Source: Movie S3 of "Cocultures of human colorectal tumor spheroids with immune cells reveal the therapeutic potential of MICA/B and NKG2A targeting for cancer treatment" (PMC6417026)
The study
The authors grow human colorectal tumor cells as three-dimensional spheroids, add human immune cells, and study how the two interact and how immune-modulating molecules affect this.

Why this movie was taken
It is one of three live-imaging movies: spheroid alone, spheroid with immune cells, and spheroid with immune cells plus the cytokine IL-15. This is the third (label "Coculture + IL15"). The spheroid is made from the HT29 human colon cancer line (about 30,000 cells at the start of coculture); healthy-donor blood mononuclear cells depleted of B cells and monocytes (about 300,000 per well) are added. IL-15 is used at 10 ng/mL. Green is the CellEvent caspase-3/-7 dye, which reports activity of these apoptosis enzymes in any cell type; grey is the transmitted-light image. Single panel, Incucyte S3 system, one picture per hour; printed clock from day 0, 0:00 to day 3, 0:00. Scale bar 200 µm.

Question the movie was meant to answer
In the presence of immune cells and IL-15, do the caspase-3/-7 signal and the shape and size of the spheroid change over time, and if so when and where?

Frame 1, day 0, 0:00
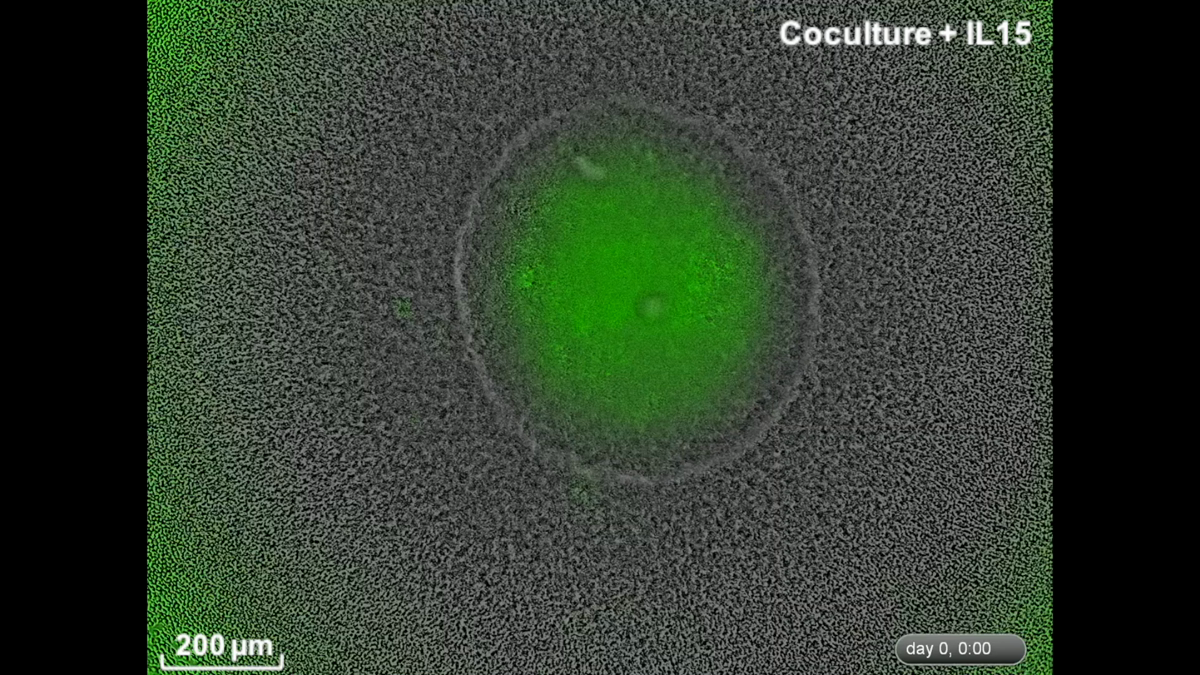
HT29 colon cancer cells have packed into a compact spheroid about 600 µm across, surrounded by a dense carpet of small cells, the added lymphocytes, mostly T cells and NK cells given the depletion of B cells and monocytes. In spheroids of this size, oxygen and nutrients typically support proliferation in the outer layers while the centre starves. IL-15 is known to signal through the IL-2/15Rβ and common γ chains, sustaining NK and CD8 T cells and raising their perforin and granzyme content. Granzyme B and death-receptor ligands can both lead to caspase-3/-7 activation in target cells. The experiment asks whether these primed lymphocytes reach the tumour cells, kill them and break up the mass.

At the start, the spheroid is intact, with a smooth, continuous border. The caspase-3/-7 signal already fills its interior, leaving a dimmer rim roughly 70–90 µm deep. Because lymphocytes have had little time to act and the signal is central, it probably reflects pre-existing death in the poorly supplied core, although tissue thickness and dye background may add to it. Few spots appear among the surrounding cells; the glow at the field's edges is probably uneven background. Immune attack would be expected to add signal at the rim first.

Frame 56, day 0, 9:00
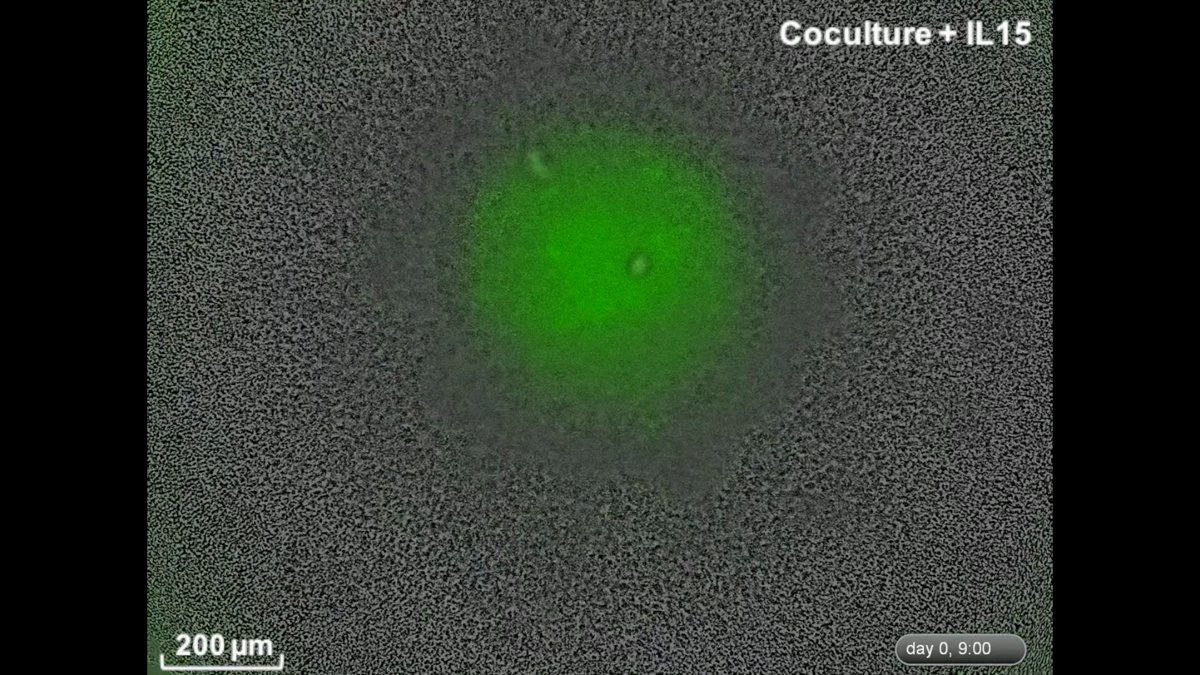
The lymphocytes next to the spheroid are gathering against it before any clear wave of killing begins. By about 3–4 h roughly half a dozen smooth patches replace the granular carpet just outside the tumour border, and by 6–9 h these have merged into an irregular smooth zone reaching roughly 50–150 µm beyond the original edge. Lymphocytes have probably piled up there into thick clusters that adhere to the tumour; floor left bare by migrating cells is less likely, because the patches keep a faint grain that the cell-free floor around a spheroid cultured alone lacks. Single cells cannot be followed here. The spheroid's sharp outline fades over the same hours while the distant carpet stays equally crisp, so lymphocytes covering or loosening the surface explain this better than a field-wide focus change.

Caspase-3/-7 signal stays central, without a bright new shell at the rim, and the bright speckles at the core's flanks soften. Widespread attack on the outer tumour cells is therefore not evident at 9 h. Contact, synapse formation and IL-15-driven arming may still be under way, as IL-15 priming commonly takes hours to days.

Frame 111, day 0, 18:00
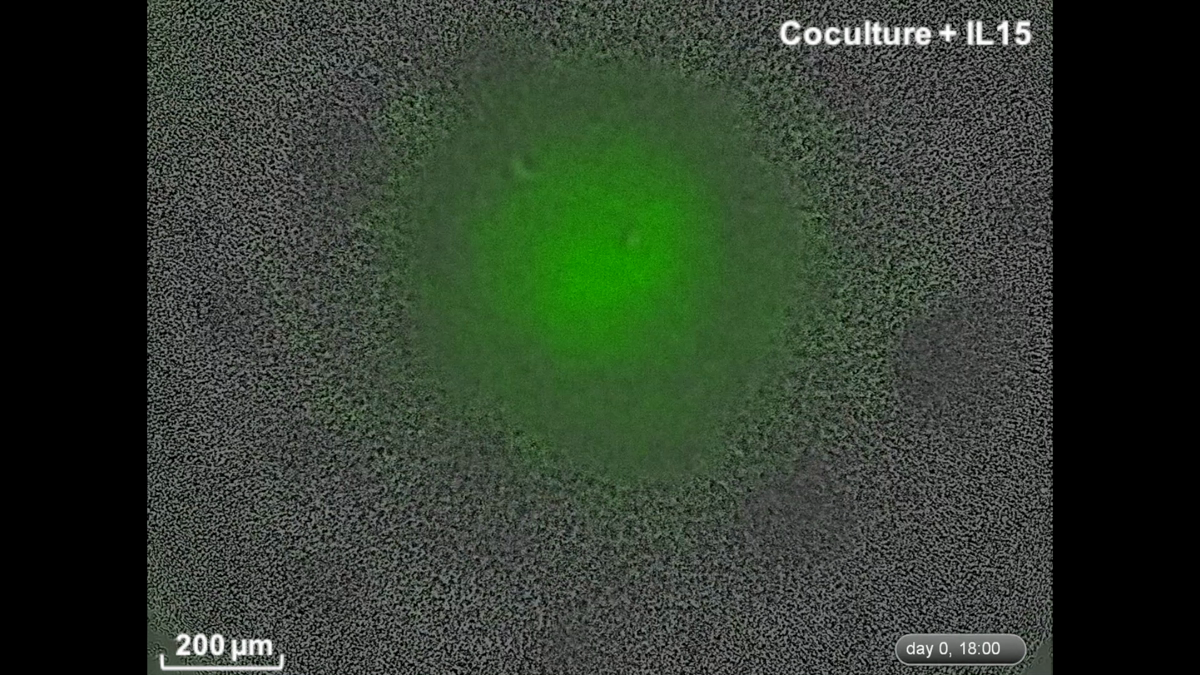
Caspase-3/-7 activity is now appearing outside the old core, the first change in this movie compatible with lymphocyte attack. From about 13–15 h, weak signal spreads through the smooth zone around the core, and fine signal appears among the small cells just beyond it. The bright centre meanwhile narrows slightly and blurs, so the change is not simply overall brightening. NK and T cells may be triggering apoptosis in outer HT29 cells, but dying lymphocytes, shed tumour cells or scattered core light could contribute; the dye cannot identify the dying cell.

The irregular smooth zone loses its lobes and draws in to a rounder mass roughly 650–700 µm across. That rounding and its diffuse signal fit a thick, cohesive layer of lymphocytes, possibly with loosened tumour cells, wrapped around the spheroid. Separate smooth patches, each roughly 150 µm wide, emerge in the carpet from about 14–15 h; they are probably lymphocyte clusters, since activated T cells aggregate through LFA-1 and ICAM-1 (PMC6143661). The tumour has not visibly broken apart.

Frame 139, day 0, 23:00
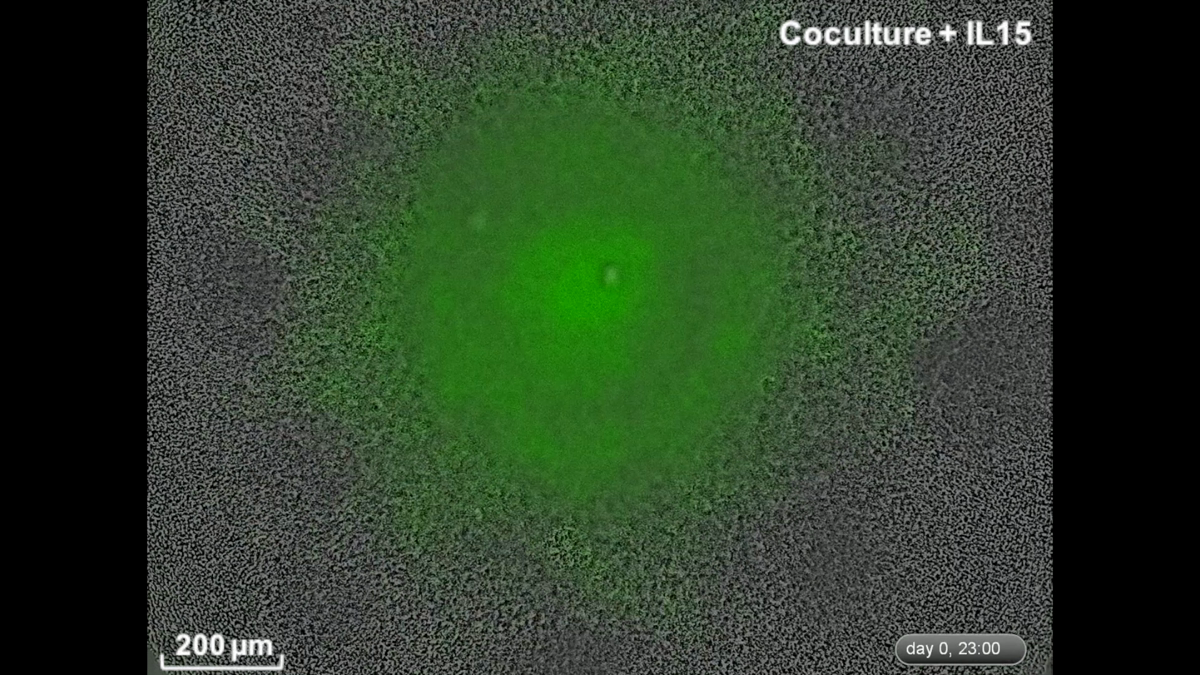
Caspase-3/-7 activity is now spreading through the outer mass, strengthening the case for lymphocyte killing that I raised at 18 h. Signal there climbs steadily and unevenly: the lower flank brightens from about 20–21 h, and by 23 h signal reaches the mass's edge almost all round. This outer gain fits perforin–granzyme or death-receptor killing of peripheral HT29 cells by IL-15-stimulated NK and T cells, but apoptotic lymphocytes in the covering layer would look the same.

The old core itself hardly changes in brightness or width. It merely looks smaller, about 250 µm across, because signal in the tissue around it rises by more than half and merges with its dimmer shoulder. The new signal is therefore added outside the core, and there is no sign that long-dead core cells are losing dye. The mass stays about 650–700 µm across, so caspase activation is rising without visible break-up.

Among the surrounding small cells, signal extends up to about 200 µm outward in lobes, between smooth patches that stay dim. If those patches are lymphocyte clusters, few of their cells are in apoptosis, while dying lymphocytes or shed tumour cells lie between them.

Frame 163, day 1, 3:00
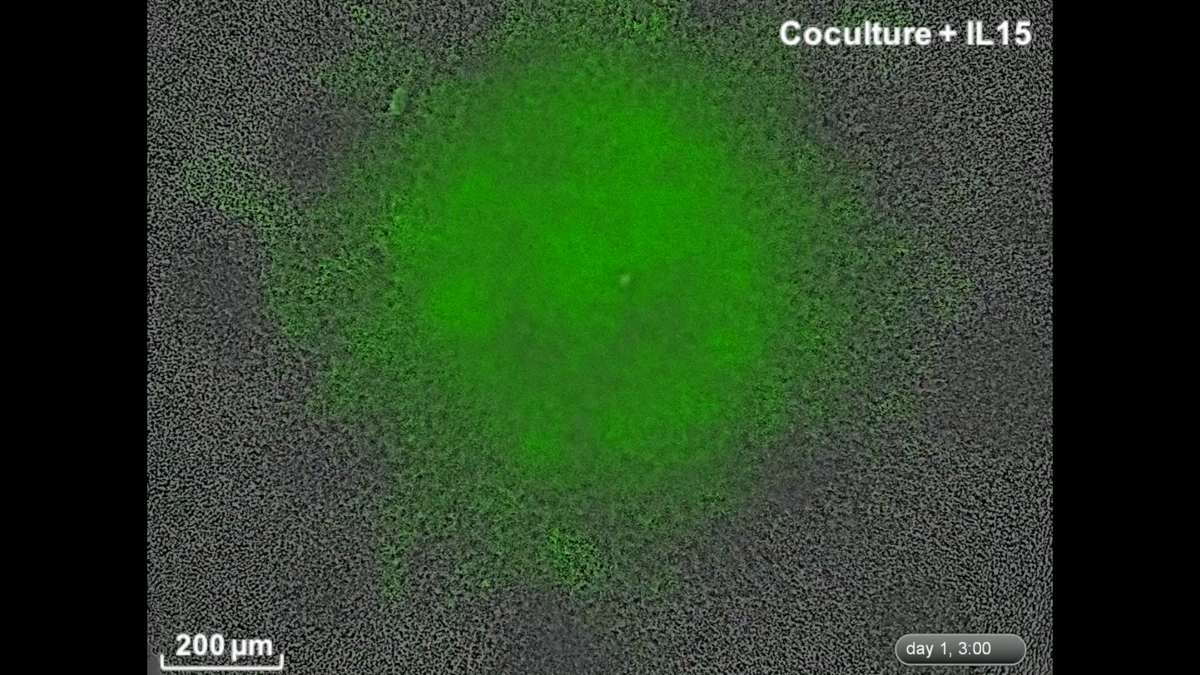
Caspase-3/-7 activation is rising fast through the mass, by nearly half in four hours, and no longer centres on the old core. The rise is steepest from 23:00 to 1:00 and is already slowing by 3:00. The core's glow first broadens toward the upper and left flanks at about 1:00. By 2–3 h, patches on the upper, left and lower right flanks approach the core, while a zone just below the centre stays dimmer. This patchy gain suggests many local killing sites, probably HT29 cells attacked by NK and T cells that IL-15 has had a day to arm. Spread from the starved core alone explains the separate flank patches less well. Apoptotic lymphocytes in the covering layer remain possible, and the projected signal cannot show how deep the killing reaches.

The mass has not fragmented, but its sharp border blurs and its upper edge lies at least 50 µm farther out, with signal now reaching the top of the field. Because the centre hardly moves, loosening or spreading of the cell layer explains this better than drift of the whole mass. Among the surrounding cells, a signal-bearing lobe now reaches about 300 µm beyond the left flank, so signal-bearing cells already span nearly 1 mm, while the smooth patches, the presumed lymphocyte clusters, remain dim.

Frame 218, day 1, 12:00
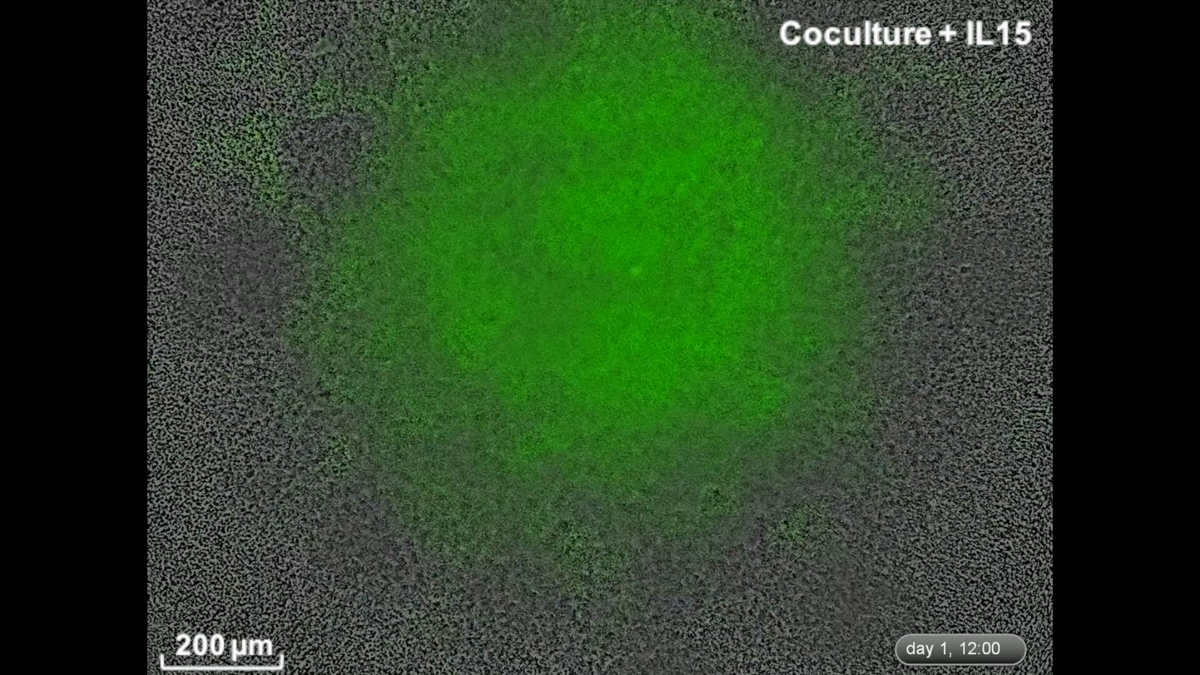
Caspase-3/-7 activity is now shifting within the mass while its extent and total hardly grow, so the steep rise I described at 3:00 has ended. The brightest level does not rise, but it sits at the display ceiling and could hide further gain. The dimmer zone below the old core fills in by about 9–11 h, while the left and outer lower flanks weaken and the right flank strengthens. This suggests that newly dying cells offset signal lost from cells already dead, but tumour rotation, drift or changing overlying cells could also move the bright areas.

The dense mass loses its sharp edge by about 7 h. A smoother, weakly positive halo replaces much of the granular, lobed surround, while the signal-bearing structure as a whole stays just under 1 mm across. Loosened HT29 cells and accumulating lymphocytes, some apoptotic, probably form this halo; out-of-focus thickness contributes. The tumour may therefore be losing cohesion at its edge, although no fragments visibly separate. The presumed lymphocyte clusters beyond it remain mostly dim, arguing against uniform lymphocyte death.

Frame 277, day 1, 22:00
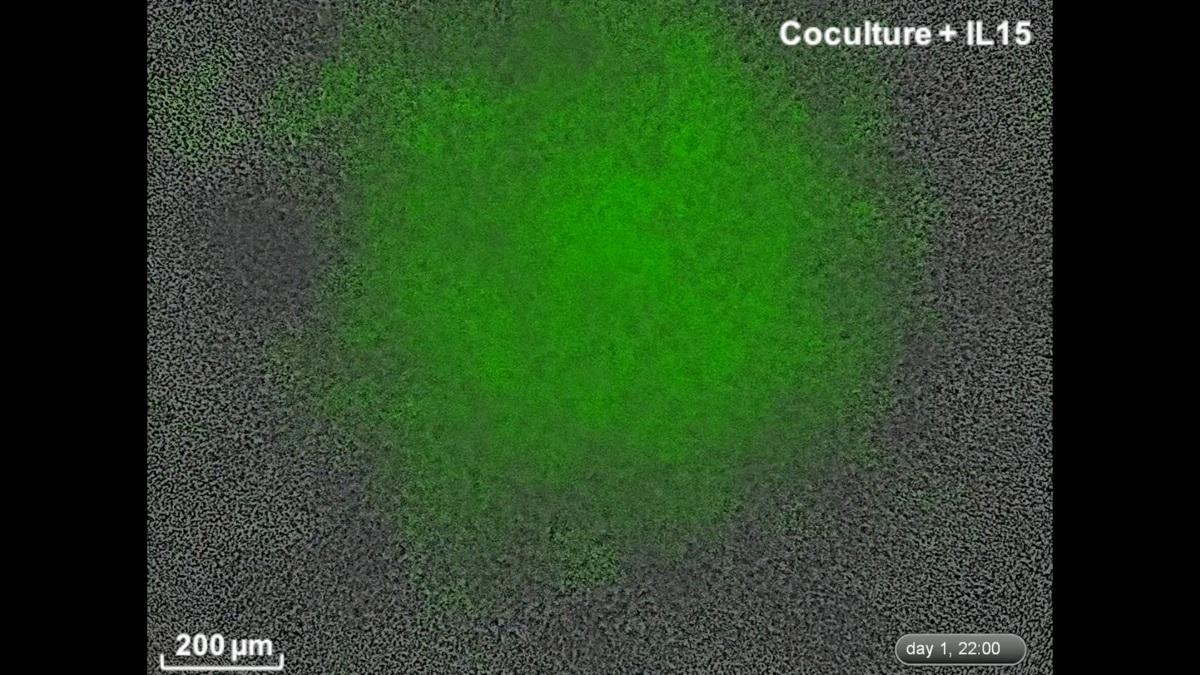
Caspase-3/-7 activity is now spreading outward a little and evening out, rather than intensifying at the centre. The moderately positive region widens by only about 50 µm, to roughly 860 µm, mainly because the left and lower-left flanks fill in from about 16–20 h, while the strongest area does not grow and the old centre keeps only a modest excess. The whole structure stays near 1 mm across, so signal is rising within the existing halo. HT29 cells killed at the periphery, probably by IL-15-armed NK and T cells, may be loosening and settling outward as the mass flattens; accumulating apoptotic lymphocytes would also widen the signal.

The upper-left flank regains a granular, signal-bearing texture, and a dimmer patch opens near the top by 20–22 h. This fits uneven loss of cohesion, although shifting lymphocytes or focus could contribute; no discrete tumour fragments separate.

Beyond the left flank, a presumed lymphocyte cluster sharpens into a rounded patch about 150 µm wide from about 18 h and stays almost free of signal. Few of its cells are therefore in apoptosis beside the dying mass, while signal grows among the dispersed cells above it.

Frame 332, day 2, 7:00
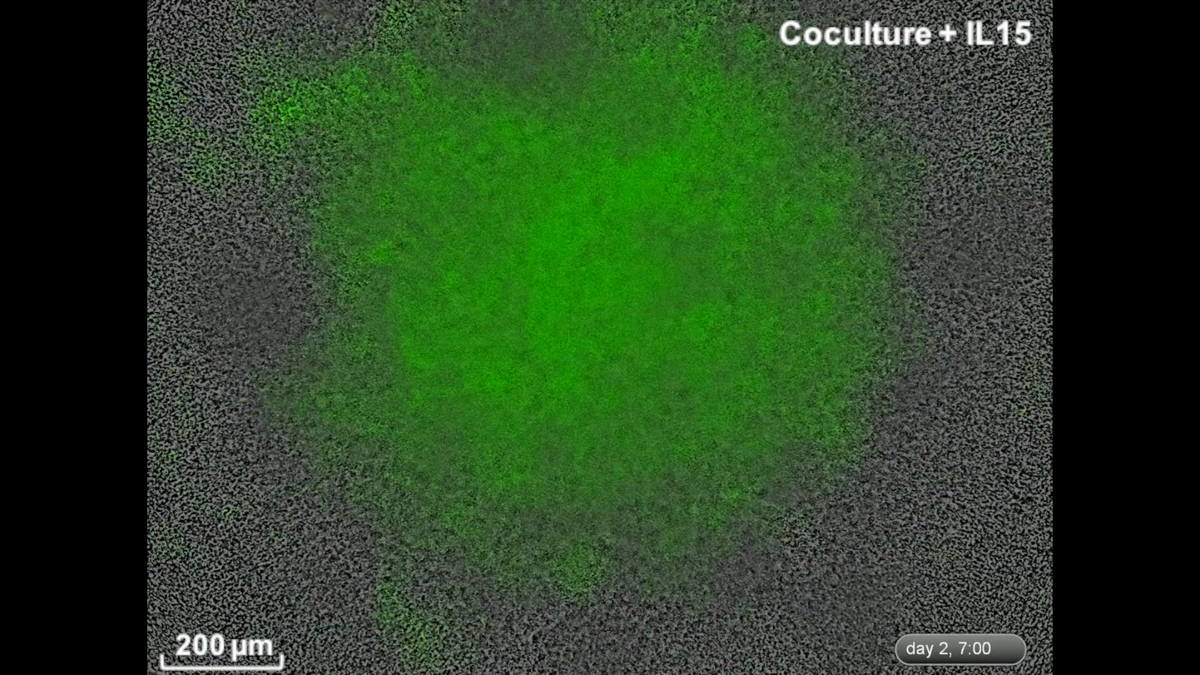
Caspase-3/-7 activity has nearly levelled off in the mass and is being redistributed. The total rises only slightly and the structure stays close to 1 mm across, but the lower and lower-left flanks gain signal from about 4–5 h, so the positive zone now nearly fills the halo, while the interior right of the old centre begins to fade by 6–7 h. New apoptosis at the periphery, probably of HT29 cells under NK- and T-cell attack, may be balancing signal lost from degrading corpses. Dead cells settling outward could contribute, as could downward drift, since a speck in the mass and the lymphocyte cluster on the left both end up about 100 µm lower.

The dim patch at the top widens from about 4 h and notches the mass. Dead cells may have detached there, or a signal-poor lymphocyte cluster may have moved over it; the projection cannot separate these. The interior is patchy rather than core-centred, without discrete fragments.

Beyond the upper-left flank, scattered positive cells become concentrated into a bright patch by 5–7 h, suggesting that dying cells or debris are aggregating. The presumed lymphocyte cluster below loses its crisp outline as it shifts, but remains nearly signal-free, so few of its cells are in apoptosis.

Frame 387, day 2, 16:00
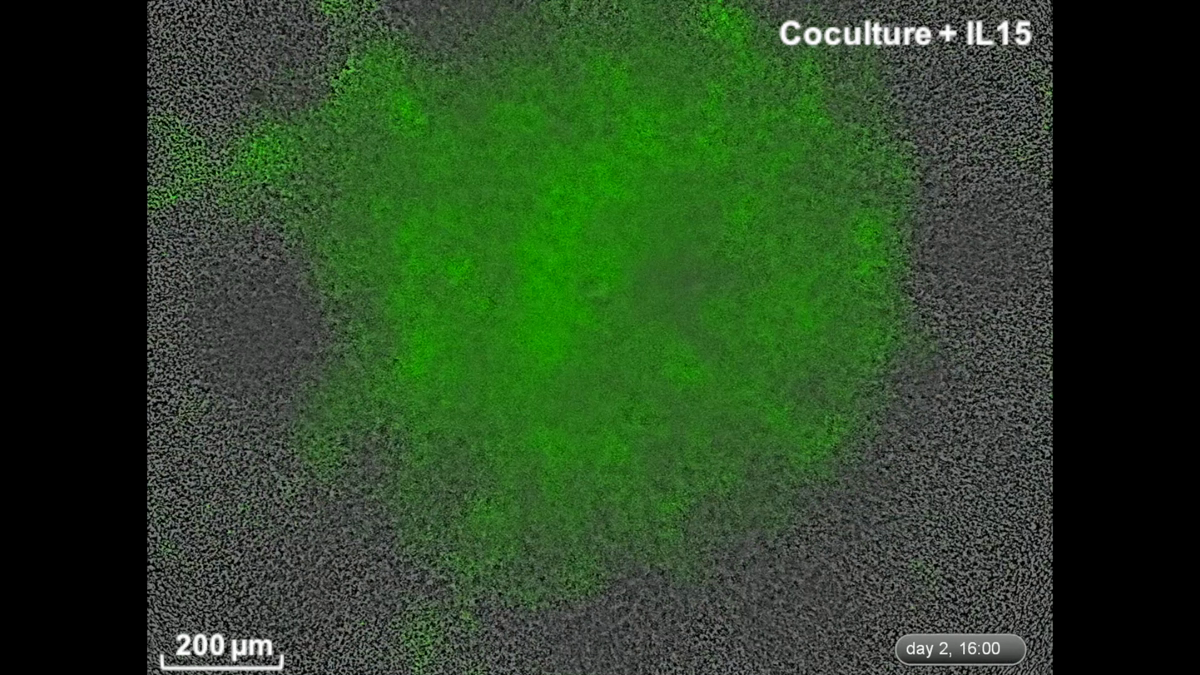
Caspase-3/-7 activity is now breaking up into local patches and fading in part of the interior, so the strongly positive area shrinks while the mass stays about 1 mm across. The dim zone just right of the old centre is already evident by about 8 h and deepens to reach roughly 150–200 µm wide by 16 h. Cells there have probably passed through apoptosis into secondary necrosis, losing dye-labelled DNA, or a signal-poor lymphocyte cluster has moved over them. Meanwhile, clumps about 50 µm wide brighten near the right edge from about 13 h, fitting continued apoptosis or gathering of dying cells at the periphery. Whether these are HT29 cells or lymphocytes remains unresolved.

The notch at the top shifts outward and leftward as signal returns beneath it, so a moving cluster now seems likelier than lasting detachment of dead cells. The presumed lymphocyte cluster beyond the left flank becomes distinct again, about 150–200 µm wide and nearly signal-free, while the positive patch above it rounds up to roughly 100 µm, probably as dying cells or debris aggregate.

